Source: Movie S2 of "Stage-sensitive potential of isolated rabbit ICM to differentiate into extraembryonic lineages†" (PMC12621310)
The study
The authors collect rabbit embryos fertilised in vivo, sort the blastocysts into stages (V to IX) by their shape, and remove the outer layer, the trophectoderm, by immunosurgery (anti-rabbit serum, then complement; lysed cells are pipetted away). The remaining inner cell mass (ICM) is cultured alone to test its developmental potential.

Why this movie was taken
It is one of the example recordings of isolated ICMs in culture, used to compare their shape changes with those of intact embryos. It shows one isolated ICM, in a single panel. Imaging is bright field in a PrimoVision time-lapse system inside an incubator (38.5°C, 5% CO2), in RDH medium with 0.3% bovine serum albumin. There is no fluorescent marker; grey levels are transmitted light only. ICMs in the study were cultured for 24 or 48 h; the length of this recording, the frame interval, the scale and the blastocyst stage of origin are not given. No clock or scale bar is visible in the first and last frames.

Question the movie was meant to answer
What happens to the size, shape and organisation of an isolated rabbit ICM during culture without its original trophectoderm?

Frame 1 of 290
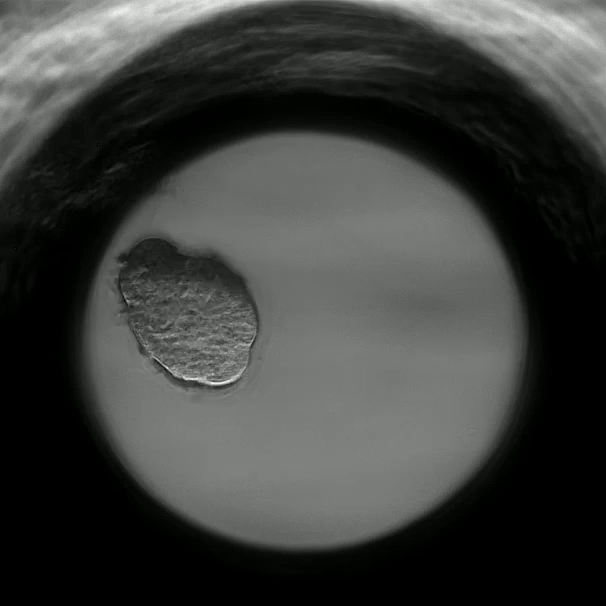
The system is a rabbit inner cell mass (ICM), the cluster of pluripotent cells that in the intact blastocyst sits against one side of the trophectoderm. In mammalian blastocysts generally, ICM cells sort into epiblast, which builds the fetus, and primitive endoderm, which lines the cavity and contributes to the yolk sac. The trophectoderm is the sealed epithelium: tight junctions and Na⁺/K⁺-ATPase let it pump fluid into the blastocoel, and its contacts help give the ICM an inside and an outside. Immunosurgery has removed that layer, so formerly sheltered cells now face the medium. The culture asks whether they stay a mass, sort into layers, or build a new outer epithelium able to enclose a cavity, as ICMs from early mouse blastocysts can.

At the start, the ICM is a coherent, solid tissue. Its cells adhere tightly enough that individual borders are hard to resolve, and no fluid-filled cavity or distinct outer layer is visible. It has not rounded up: the outline is an uneven oval with a lobe and notch at one end, probably reflecting its former shape plus handling. Small fragments clinging to one flank may be lysed trophectoderm. Bright field cannot reveal cell identities, and the darker end may be thickness or uneven illumination.

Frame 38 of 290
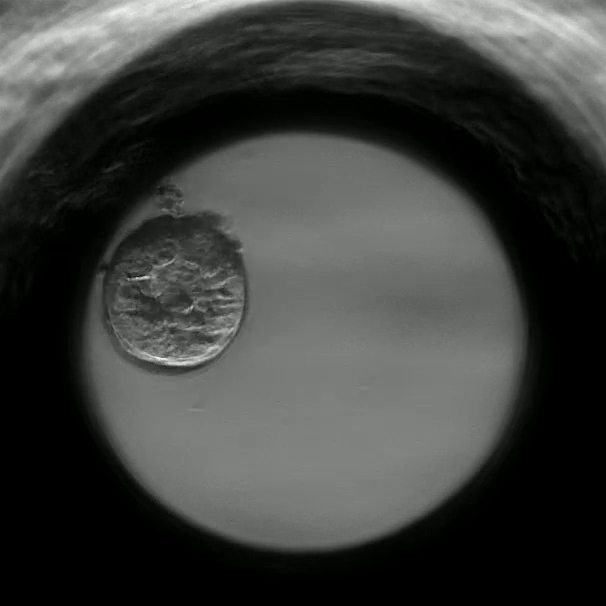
The isolated ICM is rounding up. Its lobe and notch disappear, a blunt peak at one end persists for a while and then flattens, and the tissue finishes close to a sphere. Cohesive tissues generally do this when cadherin adhesion and actomyosin tension at the exposed surface minimise free area, so these cells are probably alive and rearranging. The projected area grows only modestly, and part of that may come from a changed viewing angle: the attached debris shifts around the perimeter, suggesting the mass rolls.

Late in the interval, the interior also reorganises. Its fine, even grain gives way to coarse ridges and curved boundaries around patches near the centre, while the outer edge becomes smoother. My guess is that small fluid pockets are opening between cells as outer cells begin to seal the surface and transport ions inward. Sharper cell borders, dying cells or a different focal plane could look similar, and no single clear cavity is present yet.

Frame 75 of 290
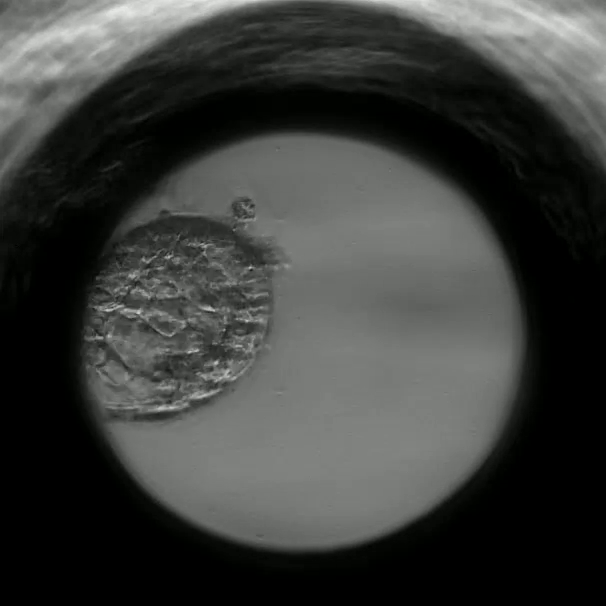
The isolated ICM is now swelling, and fluid accumulation probably drives it. Its visible profile grows by roughly half, even though the well edge hides part of one side. A rounded, translucent compartment opens off-centre by frame 48, away from the debris-bearing flank, with smooth curved boundaries beside coarser tissue. This strengthens the earlier guess of internal fluid pockets. Outer cells have probably formed enough of a tight-junction seal to hold fluid drawn in by ion transport, as trophectoderm does in intact blastocysts. Bright field cannot show whether these cells have become trophectoderm or another epithelium, such as primitive endoderm.

Expansion is already interrupted by sudden losses. At frames 53 and 61 the mass shrinks by about a fifth within one frame, the compartment becomes smaller or harder to see, and at 61 the outline puckers into lobes. It enlarges again each time, with pale, partitioned spaces in the same region by frame 75. A brief leak or contraction followed by resealing fits better than rolling or focus, because the attached debris stays on the same flank. Much of the interior remains ridged, so this is not yet one clean blastocoel-like cavity.

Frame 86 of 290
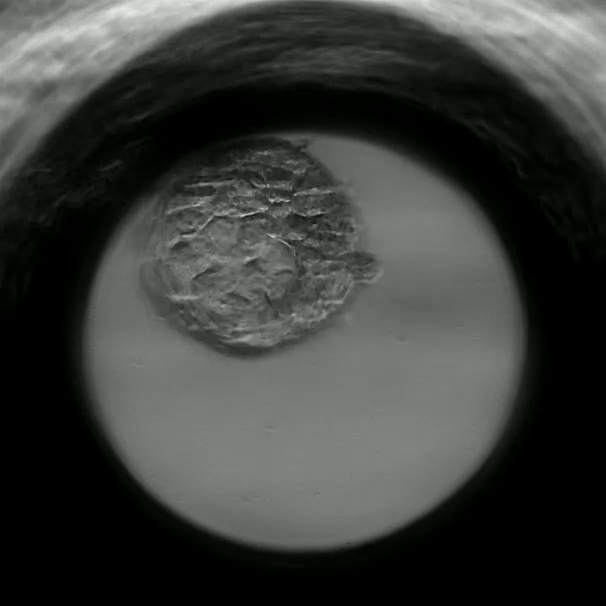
The isolated ICM has now built a substantial fluid cavity, then lost much of its volume within about one frame. The pale spaces give way to one broad, clear compartment by frame 82, surrounded by a rim of cells, some bulging inward as rounded or wedge-shaped profiles. The rim is thicker on the debris-bearing flank. A shell able to hold fluid under pressure would produce this, supporting the idea of a sealed, ion-transporting outer epithelium, though its identity remains unknown.

Between frames 82 and 83 the projected area falls by more than a quarter, and by frame 84 tissue fills most of the lumen. Shrinkage this much faster than the preceding swelling suggests that pressure opened a junctional leak, probably helped by actomyosin contraction. Rolling could hide a cavity, but explains the simultaneous shrinkage less well while the attached debris stays on the same flank.

By frame 86 the mass is larger again, with small partitioned pale areas, so resealing and refilling have probably begun. Intact mammalian blastocysts also collapse and re-expand.

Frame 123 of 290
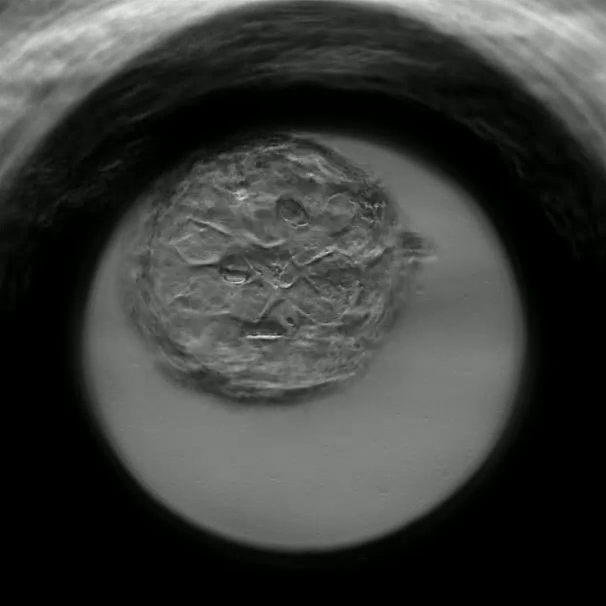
The shell around the ICM cavity now works as a sawtooth: it fills gradually over several frames, then loses fluid within about one. It shrinks at frames 88, 98, 102, 108 and 114, each time by roughly 15 to 25% of its projected area, and is larger again by the next frame. The later refills reach further, so the area peaks at frame 121, about twice that at frame 86, before a slower loss leaves it roughly 60% above frame 86. Slow filling and sudden emptying fit steady inward ion and water transport against junctions that leak as tension rises, then reseal. Cell division may contribute to long-term growth, but would not explain the rapid reversals.

The pale lumen broadens through frames 105 and 111, while tissue stays thicker on the debris-bearing flank. That lopsided arrangement resembles a blastocyst, but bright field cannot say whether the thicker part is a new ICM. From about frame 108, dark wedge-shaped and rounded bodies project from this flank over the lumen, and by frame 123 angular borders meet across its middle. The bodies could be mitotic or dying cells, or fluid-filled vesicles. The borders may be cells of the wall seen face-on, strands crossing the cavity, or folds, since the wall is slackening by then. The shell's identity remains unresolved.

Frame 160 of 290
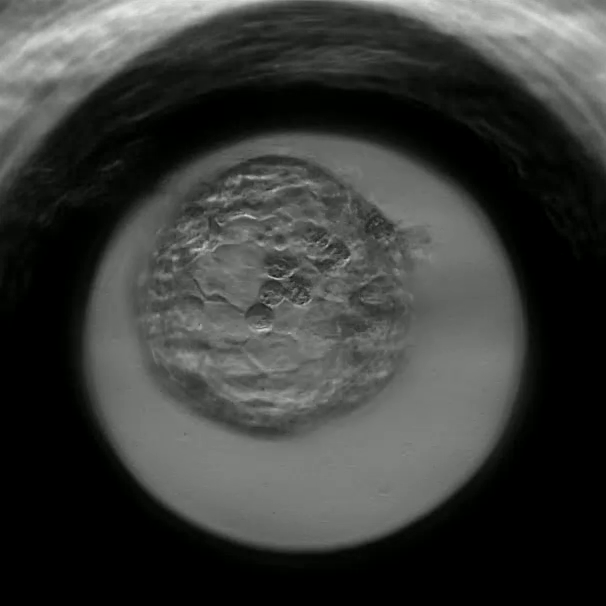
The shell empties almost completely, then pumps back up to its largest size so far through more fill-and-leak cycles. After a slow decline to frame 126 and a partial recovery, it loses nearly half its projected area between frames 129 and 130, or about 60% of its volume if near-spherical, and dense tissue replaces the visible lumen. By frame 137 it regains the frame 121 peak, so even this loss leaves ion transport intact and the junctions able to reseal. Smaller sudden losses follow at frames 138, 146 and 151 to 153. The area then peaks at frame 157, about a third above frame 121, and almost halves again by frame 159. Pressure-driven junctional leaks, perhaps with contraction, fit best. At frame 160 the wall is still thrown into ridges, as a suddenly slackened sheet would be, but the shell is already slightly larger than at 159, so refilling has probably begun.

When expanded, the wall's converging folds give way to broad, smooth facets with thin borders, which favours flattened epithelial cells seen face-on over strands crossing the lumen.

A smooth round cell near the debris-bearing flank persists from frame 141 to 153 without visibly dividing, and granular bodies lie in its place at 154. Neighbouring bodies turn granular by about frame 144, persist as clusters and survive the collapse. This fits dying or extruded cells better than mitosis. A single focal plane cannot show whether they lie inside or outside the shell.

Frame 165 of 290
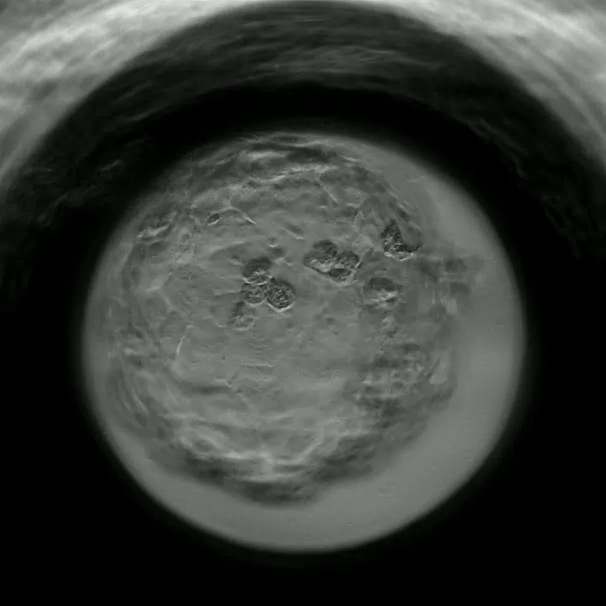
The shell goes on refilling after the collapse, swelling in every frame to its largest size yet. Its projected area grows by about two-thirds, which roughly doubles the volume if it is near-spherical, and it edges slightly past the frame 157 peak. In relative terms this is about as fast as the refill after frame 130, so pumping has kept pace with the larger shell. A slack wall probably offers little resistance at first, though some flattening in the well could exaggerate the area.

As pressure returns, the ridged wall unfolds into large, thin-bordered facets across the centre. Folds persist at the lower edge and on the debris-bearing flank, where tissue may be thicker.

The granular bodies keep their size, but their two main groups separate roughly in proportion to the expansion, suggesting that they are attached to the stretching wall. The smooth round cell beside one group becomes fainter and more granular. It could be flattening, degenerating or leaving focus; no division is visible.

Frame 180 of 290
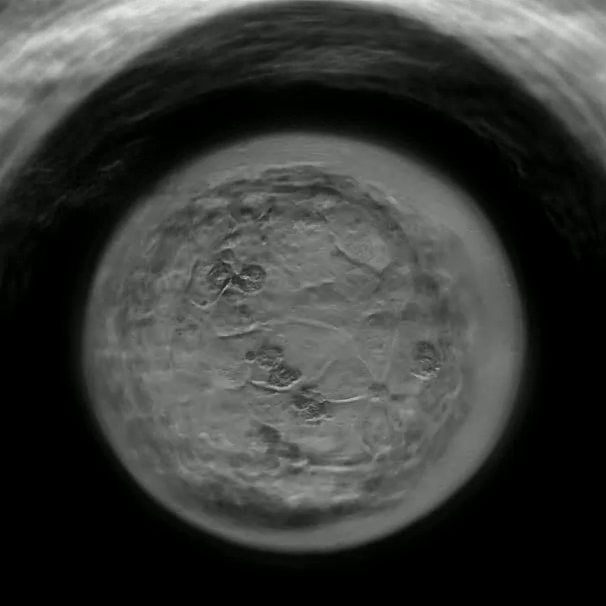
The shell stops gaining volume steadily and instead swings around a plateau while it turns in the well. It loses about a sixth of its projected area by frame 168, regains it and a little more by frame 173, dips by roughly a tenth at frame 178 and recovers by frame 180. Ion-driven water entry probably now roughly balances small leaks and the resistance of the stretched wall. The blunt lower bulge also rounds off, as expected of a pressurised, cohesive epithelium.

From frame 173 to 180, the granular bodies swing around together in the same order, and flank tissue moves onto the visible face. This coordinated motion favours whole-shell rotation over migration and strengthens the case that the bodies are attached to the wall. They still fit dying or extruded cells.

Large, thin-bordered facets remain across the newly exposed wall, suggesting that flattened epithelium covers much of the cavity. The dark lower rim stays put as the wall turns, so my earlier suggestion of thicker tissue there is weakened; it may be an edge effect.

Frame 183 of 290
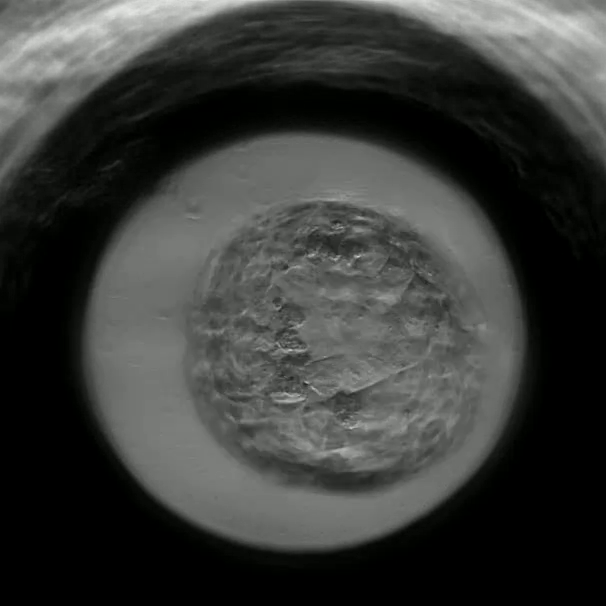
The shell around the cavity collapses again, a large loss within a single frame interval. It roughly holds its volume through frame 182 while still turning slowly. Then its projected area drops by a third to two-fifths, or about half the volume if it is near-spherical. The fraction lost is somewhat smaller than in the collapses at frames 130 and 159, but it erases most of the gain since frame 160. Such a sudden loss after a plateau suggests a junction giving way under tension, with elastic recoil and probably actomyosin contraction expelling fluid. Slower pumping alone would hardly deflate it this fast.

As the wall slackens, its outer zone folds into dense ridges, but some broad, thin-bordered facets survive across the centre. The epithelium therefore stays coherent around a remaining lumen, with no visible rupture site. Several granular bodies, with a small round one beside them, remain in a cluster rather than being flushed away. This fits attachment to the wall, although rotation makes individual matches uncertain. No resealing is visible yet.

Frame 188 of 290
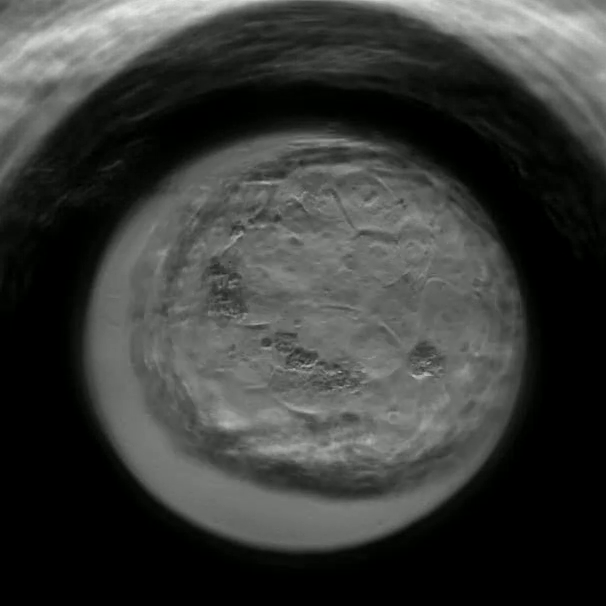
The shell reseals almost at once and pumps its cavity full again. Its projected area rises in every frame, ending about 60% above frame 183, close to its pre-collapse plateau; if it is near-spherical, the volume has roughly doubled. Recovery takes about five frames, much as after the frame 159 collapse, so repeated fluid loss has not noticeably impaired ion transport or junction repair. Such a repeatable cycle favours a local, reversible junctional leak over lasting damage.

The shell turns and shifts in the well until about frame 186, then inflates with little further turning. Its outer ridges unfold into broad, thin-bordered facets, some containing small oval outlines that may be nuclei of flattened cells. The granular bodies, nearly a continuous chain at frame 185, spread into three groups while changing little in size. A stretching wall carrying them would do this, and the small round body stays beside the middle group. They still fit dying or extruded cells.

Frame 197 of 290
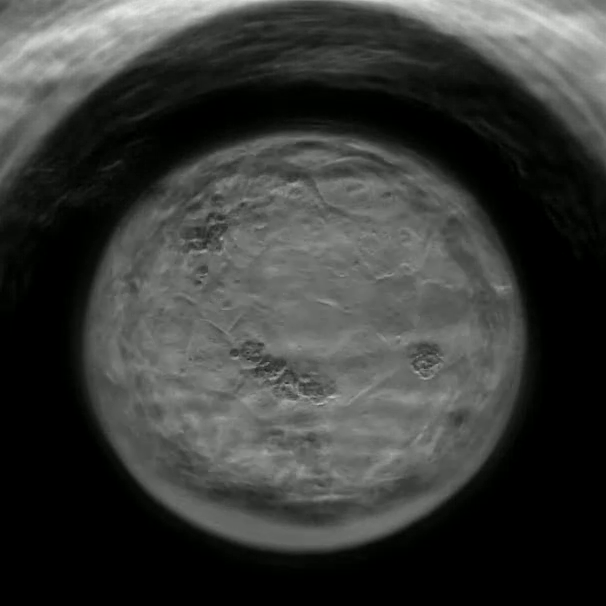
The shell loses some fluid, then recovers and inflates to its largest size so far. After a slight rise at frame 189, its projected area falls by roughly a fifth by frame 192, over about two frames. It then grows by about a third by frame 197, nearly filling the well. The dip is shallower than the frame 183 collapse, and the wall stays mostly smooth, so a minor junctional leak or brief contraction is more likely than a large breach. Ion-driven water entry then wins again. Contact with the well may soon limit sideways expansion, making area a poorer measure of volume.

The shell turns little, and the granular groups move slightly closer during the dip and spread apart during refilling, while the middle group keeps its size and its small round companion. This again fits attachment to an elastic wall. Thin lines run from both ends of the middle group, so these probable dead or extruded cells may be lodged along cell borders or a shallow fold.

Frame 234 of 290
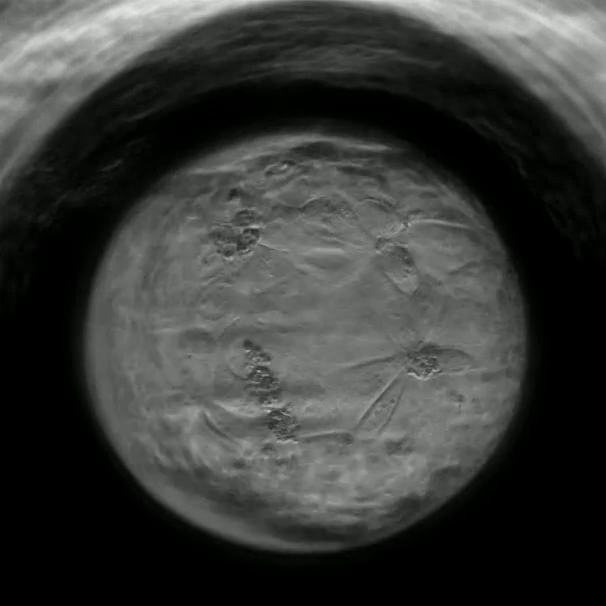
The shell now fills the well and repeatedly loses and regains modest volumes, so the walls limit its sideways growth and its outer outline underreports changes in volume. The gap at the lower edge closes by frame 201, opens suddenly at 206, closes by 215, opens again within one frame at 222, then closes by 228; a smaller gap returns by 234. The granular groups draw up to about a tenth closer at 222 and spread apart again by 228, so shrinkage explains this better than drift. Small reversible leaks or contractions, with ion pumping refilling the cavity, fit best. Sudden opening and gradual closing repeat the earlier sawtooth.

Wall tension also seems to be redistributed. After 222, the chain of granular bodies turns steeper while the other groups largely keep their places, which suggests local stretching or cell rearrangement more than whole-shell rotation. By 226, straight lines converge on the isolated granular group, even with the shell nearly full. They may be tension folds anchored there, or borders of cells gathered around dying or extruded material. An elongated granular profile near the upper wall by 234 remains unidentified.

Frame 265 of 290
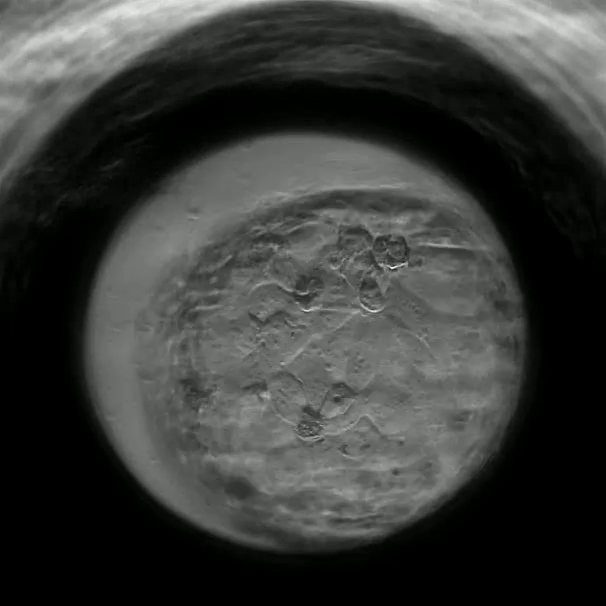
The shell takes up fluid until about frame 262, then loses much of it within three frames. From frame 239 to 260 the well fixes its outline, apart from a small gap at 247, but the granular groups end up farther apart, so ion-driven filling is still stretching the visible wall, perhaps flattening it against the well. By frame 265 the shell has pulled away from the upper wall and one side, losing roughly a quarter of its projected area. A junctional breach with elastic recoil fits again; the lumen and many facets survive.

The straight lines around the isolated granular group flank tapered cell profiles, and after collapse curved, petal-like cells surround what is probably the same group. This favours cell borders over simple tension folds. In other epithelia, neighbours form similar rosettes around extruding cells.

A smooth round cell appears near the chain at frame 249 and is still there at 253; by 255 only a smaller, darker body lies nearby. Condensation or death is possible, but no daughter pair is visible. After collapse, other rounded bodies stand out, perhaps simply because the wall has relaxed.

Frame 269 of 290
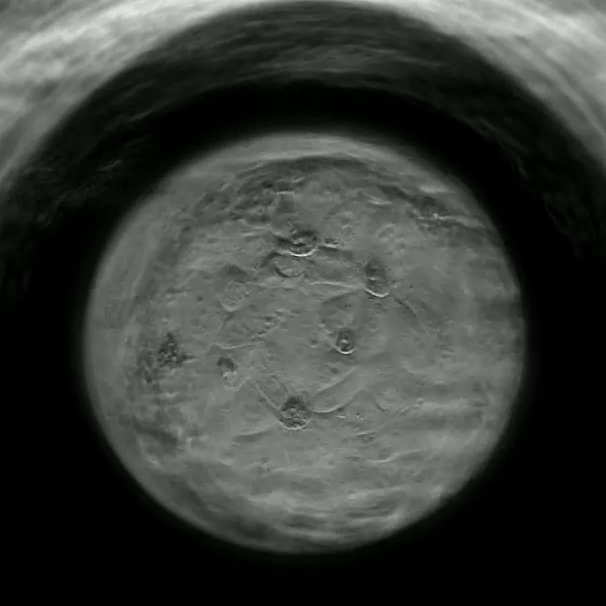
The shell reseals and refills its cavity again. Its edge advances toward the well wall in every frame, and the projected area grows by roughly a quarter until it nearly fills the well. This recovery again favours a reversible junctional leak, with ion pumping intact even this late in the recording.

As pressure returns, the visible wall stretches unevenly. The three main granular landmarks move apart by about a tenth to a third, while the petal-like cells around the isolated group lengthen into straight, tapered borders. The rosette arrangement therefore survives, its shape changing with wall tension.

Not every body follows the wall. A small round body appears beside the oval granular one at frame 266 and by 268 lies about twice as far away, more than the stretch explains. It could be a loosely held dying or extruded cell, or a motile one; no division is visible. My earlier view that the bodies are wall-attached therefore holds only for the main groups. The dark paired bodies move toward the upper flank and blur, possibly carried around the curved wall.

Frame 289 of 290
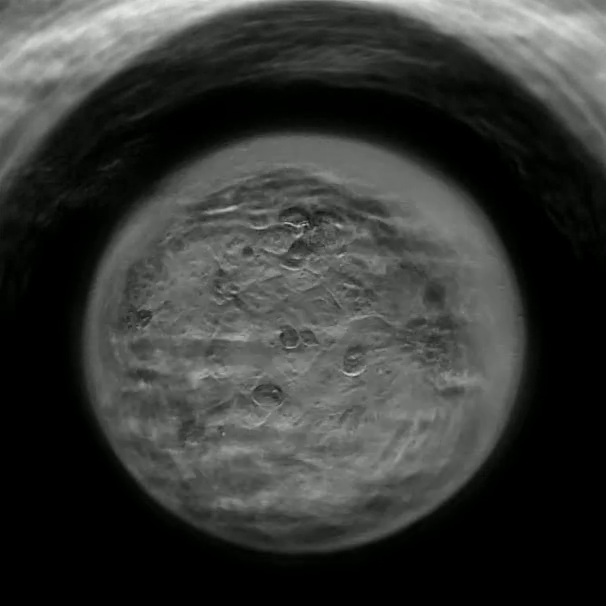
The shell goes through another full cycle of collapse and refilling and then starts a further collapse, so it ends this interval still pumping but still unable to hold full pressure. It fills the well through frame 276 while its wall turns, bringing upper-flank bodies onto the face. Within one frame, at 277, it pulls far away from the upper well wall and loses roughly 30% of its projected area. It is already larger at 278 and nearly fills the well by about frame 282, then loses perhaps a fifth between frames 288 and 289. Repeated junctional failure, probably with contraction, still fits best; no resealing is visible yet.

A tapered cell in the lower half becomes drop-shaped at the frame 277 collapse, narrows when the shell refills and rounds again at the end, as expected of a cell held within the stretched wall. A companion appears beside the central round body at frame 284. By 285 each is about as large as the single body was, which fits a neighbour arriving or coming into focus better than fragmentation or division into halves.

Overall, a solid ICM became a thin-walled, fluid-filled vesicle without its original trophectoderm. No distinct new ICM is resolved, and the wall's identity needs lineage markers.

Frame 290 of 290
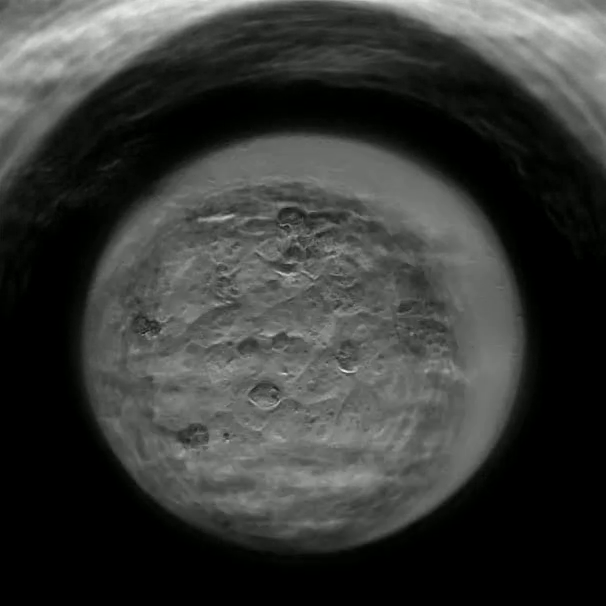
The shell is still losing fluid when the recording ends. Its edge draws further from the upper well wall and one side, and its projected area falls by about 5 to 10%, less than in the preceding frame. The leak, or the contraction behind it, is probably tailing off, but no resealing is visible. The main granular groups move slightly closer, as expected if a slackening wall carries them, and a lower group comes into sharper view, probably because the wall settles into focus.

The central pair stays together. Both bodies keep nearly the same distance from the nearby round cell and from each other, and a third, darker body stands out beside them. The pair is therefore probably held in or on the wall, and the third body may simply have been uncovered or brought into focus as the wall relaxed. Neither daughter cells nor dying cells can be confirmed.

The ICM therefore ends as a partly deflated but coherent epithelial vesicle.

